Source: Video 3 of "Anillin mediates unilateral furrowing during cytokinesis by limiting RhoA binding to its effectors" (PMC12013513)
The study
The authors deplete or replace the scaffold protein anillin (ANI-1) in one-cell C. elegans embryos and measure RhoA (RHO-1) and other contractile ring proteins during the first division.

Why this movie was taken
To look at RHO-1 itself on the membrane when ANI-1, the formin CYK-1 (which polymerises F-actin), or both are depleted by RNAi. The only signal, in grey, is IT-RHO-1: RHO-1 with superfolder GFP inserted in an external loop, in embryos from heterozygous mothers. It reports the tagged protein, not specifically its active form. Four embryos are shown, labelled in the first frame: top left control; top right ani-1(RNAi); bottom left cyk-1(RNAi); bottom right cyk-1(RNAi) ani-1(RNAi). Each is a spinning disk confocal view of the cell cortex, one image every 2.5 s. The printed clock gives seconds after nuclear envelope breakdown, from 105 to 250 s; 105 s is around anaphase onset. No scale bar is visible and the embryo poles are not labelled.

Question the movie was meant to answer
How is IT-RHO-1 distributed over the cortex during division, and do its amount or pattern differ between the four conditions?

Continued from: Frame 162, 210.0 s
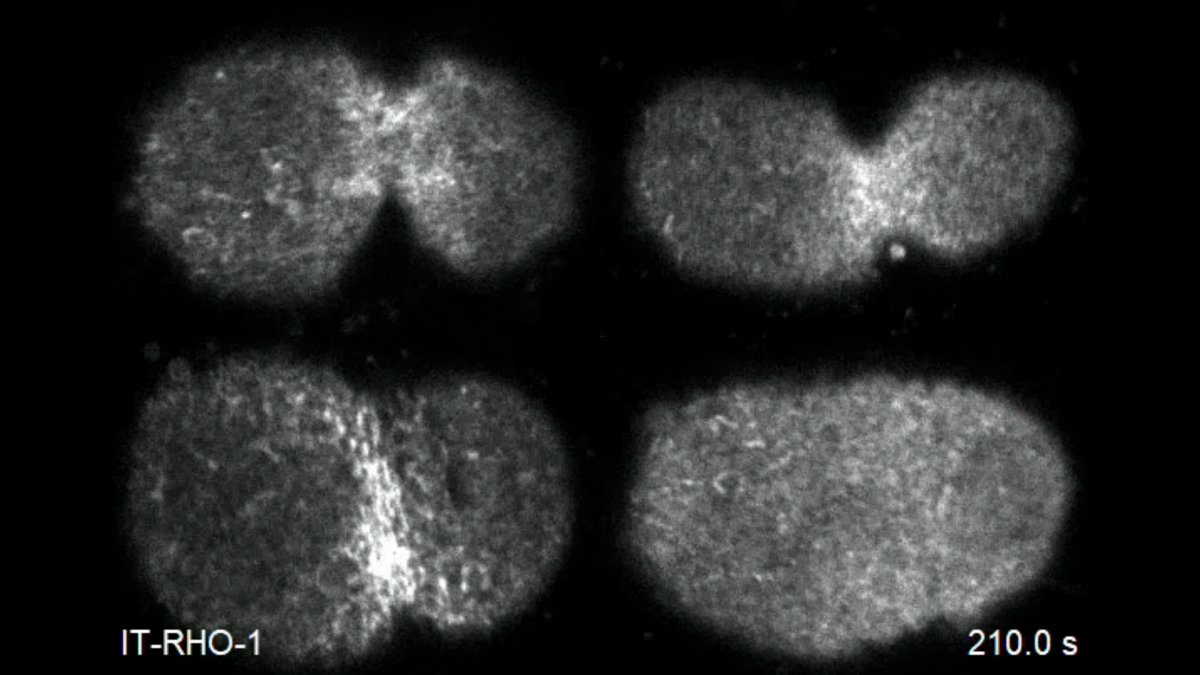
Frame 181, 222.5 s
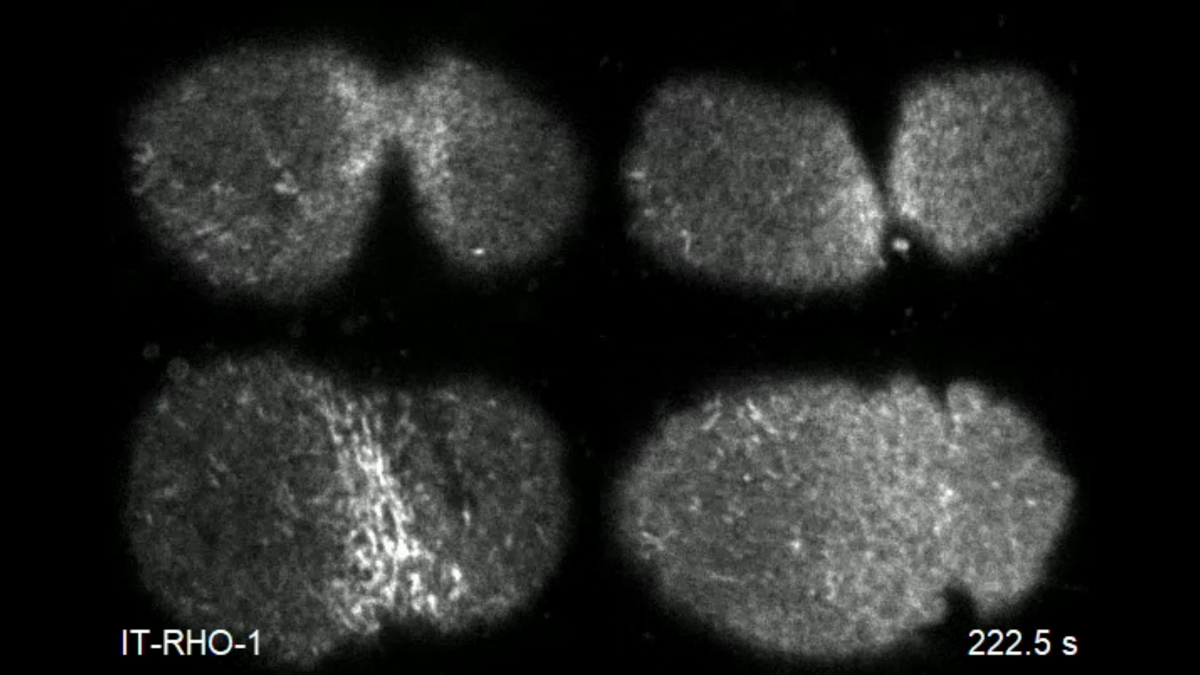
The ani-1(RNAi) furrow now passes through the imaged cortex. Its neck narrows slowly until about 215–217.5 s, then gives way within about 5 s, leaving a thin gap between the two halves by 222.5 s. RHO-1 remains smooth along both new flanks, brightest at the tip of the larger cell. Parting in this plane is not completion: the halves are probably still joined deeper, and in an end-on view of other embryos from this study the ring is still open without ANI-1 after the control's has closed.

The control's one-sided V deepens more steadily. RHO-1 loses its patches and splits into dimmer bands lining the furrow, probably because the ring carries the richest cortex out of focus, though activation may also be declining.

Without CYK-1, the dense RHO-1 knot loosens into separate strands with little ingression, so tension there may be relaxing.

In the double depletion, small ruffles at 215 s become opposed notches by 220 s, just toward one pole from the centre of the RHO-1 belt. The belt is smooth and about 1.4 times its flanks, with an edge that sharpens as the larger half dims. Sustained diffuse RHO-1 thus triggers contraction again; whether it holds is open.

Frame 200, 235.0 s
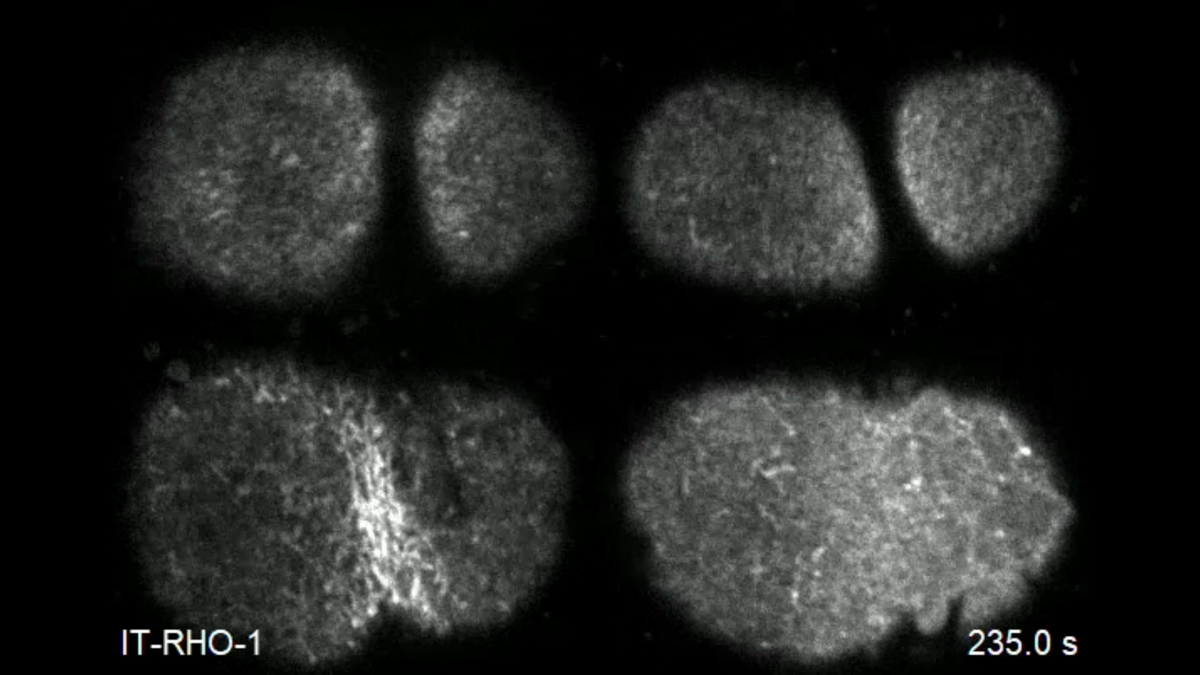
The control furrow now passes fully through the imaged cortex, and RHO-1 leaves its equatorial peak as closure ends. The remaining bridge thins from 225 s, is barely visible at 227.5 s and has parted by 230 s, and the two halves then round apart. RHO-1 lines both new flanks but dims and breaks into small patches, probably because midzone-driven activation is declining and the richest cortex has moved deeper with the ring. The ani-1(RNAi) flanks stay smooth and fade little so far: at 235 s the larger cell's flank is still about 1.7 times its interior, against 1.5 in the control, although that embryo parted first.

Without CYK-1, the strands pack again into a slim equatorial bundle and a cleft beside it opens briefly at 230 s. The loosening I read as relaxing tension was therefore a fluctuation; contraction continues with little net ingression.

In the double depletion, one notch smooths by 227.5 s, while the opposite one persists as a narrow cleft among small lobes. The diffuse RHO-1 belt holds, broad from mid-cell toward that end and without strands. Contraction there lasts longer than before, but stays local, probably buckling the cortex rather than constricting it.

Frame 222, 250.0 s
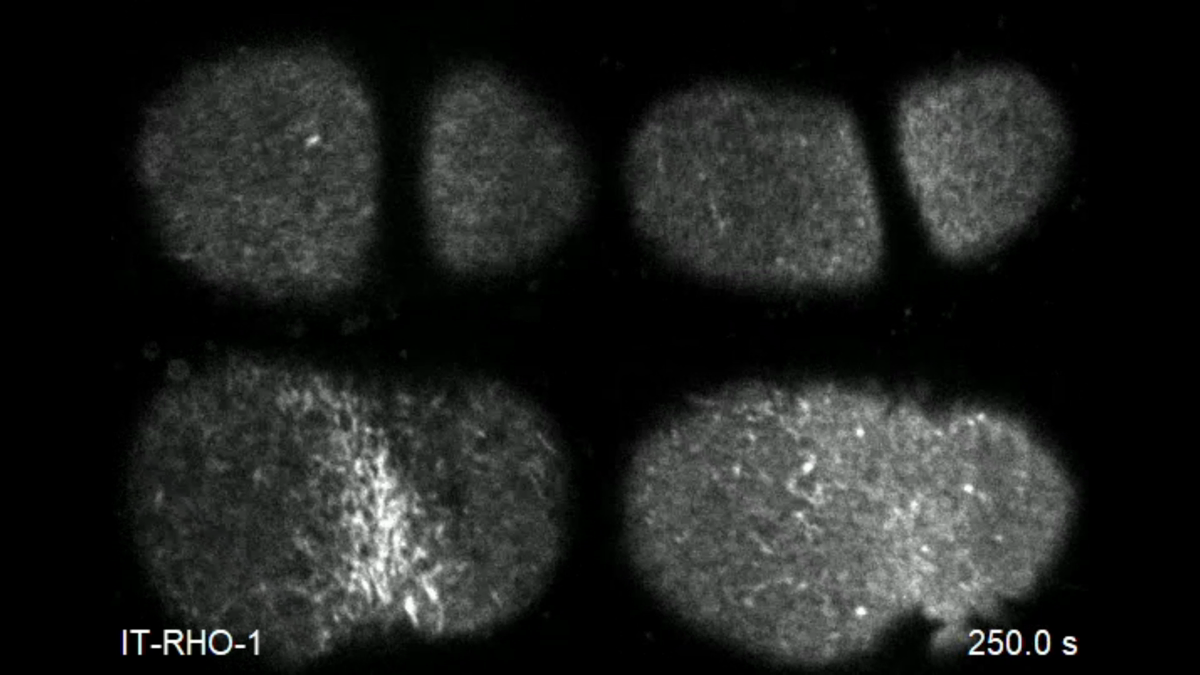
RHO-1 returns toward its even resting state where division has passed through the cortex, but stays zoned where it has not. In the control, flank enrichment fades and is almost gone in the larger cell by 250 s, leaving fine, even signal as the facing sides flatten. The ani-1(RNAi) flanks dim more slowly: the larger cell's flank is still about 1.4 times its interior, and the smaller cell is brighter overall. Midzone-driven activation is probably ending, with RhoGAPs and membrane turnover clearing the rest. Clearance does not need ANI-1, though one embryo cannot show whether its loss delays it.

Without CYK-1, the bundle loosens from about 240 s into a wider mesh of short clusters and the outline barely ingresses. RHO-1 therefore outlasts the control zone here, perhaps because ANI-1 clusters persist and no furrow carries them inward.

In the double depletion, opposed notches form a shallow, off-centre waist by 240 s; one stays open while the other shallows by 250 s. My reading of purely local buckling was thus too narrow: weak constriction occurs. The diffuse RHO-1 belt spans the waist as strongly as before, with puncta and curled strands, possibly membrane folds, but no equatorial bundle. Its persistence shows that lasting RHO-1 enrichment does not depend on those bundles.

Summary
RHO-1 organises the contractile ring. In other work, midzone-stimulated ECT-2 activates it at the equator, where it engages CYK-1, myosin II and ANI-1. At 105 s it is nearly even in the control and ani-1(RNAi) embryos but already raised at mid-cell in both embryos lacking CYK-1. The control forms a mottled band by 130–137 s; patches then flow from the brighter half into the equator, the band narrows (167–185 s) and lines a furrow that crosses the imaged cortex by 230 s. RHO-1 is nearly even again by 250 s. The ani-1(RNAi) embryo follows a similar course with a smoother zone, slow narrowing, parting in this plane by 222.5 s, and flanks that fade more slowly. Without CYK-1, RHO-1 builds strands that flow together into a bright equatorial bundle; the waist reaches about two thirds of the cell's width by 165–185 s, then stalls, and the bundle persists to 250 s. Without both, brief patches give way from about 185 s to a smooth, lasting mid-cell belt beside which notches open and relax, ending as a shallow waist. Probably ANI-1 clusters RHO-1 at the membrane, while CYK-1-made actin restrains it and supports ingression.

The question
The movie answers this partly. Pattern clearly differs. At 185–210 s, equatorial RHO-1 is patchy in the control, smooth but zoned in ani-1(RNAi), strand-like in cyk-1(RNAi), and a smooth, diffuse belt in the double depletion. The strands seen without CYK-1 therefore seem to need ANI-1, but equatorial enrichment does not. Relative to each embryo's own flanks, the peak is about 1.7-fold in the control, 1.9-fold in ani-1(RNAi), 2.5–3-fold in cyk-1(RNAi) and 1.4–1.5-fold in the double depletion. Differences in amount are only suggested: each condition is one embryo, display scaling may differ, folds add signal, and the tag reports total RHO-1, not active RHO-1.

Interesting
1. RHO-1 first enriches over the half that becomes the smaller, presumably posterior, cell, then moves to the equator (control and ani-1(RNAi), 135–185 s). This is unexpected, because ECT-2 is preferentially lost from the posterior cortex at anaphase [PMC9799973]. Total RHO-1 may not follow its activator, or the posteriorly displaced midzone may act there. The pattern is clear; its cause is uncertain. Test with an active-RhoA sensor and ECT-2 together, a PAR marker and par mutants.

2. Patches in the double depletion rise and fall within about 10–15 s, one shrinking as it peaks at 137.5–140 s, before a stable belt forms by 185 s. This could be excitable activation with delayed inhibition, later overridden by steady midzone input, neither requiring normal CYK-1 levels. Confidence is moderate for the pattern and low for the mechanism. Test with faster imaging, a membrane marker and depletion of the RhoGAPs RGA-3/4.

3. RHO-1 density and ingression uncouple: the strongest zone (cyk-1(RNAi)) narrows the cell early, then stalls, while the double-depleted belt lasts over a minute yet its notches repeatedly relax. Force transmission may be limiting. I am moderately sure of the pattern, but deeper ingression is unseen. Test with myosin and actin imaging, laser cuts and cross-sections through the division plane.

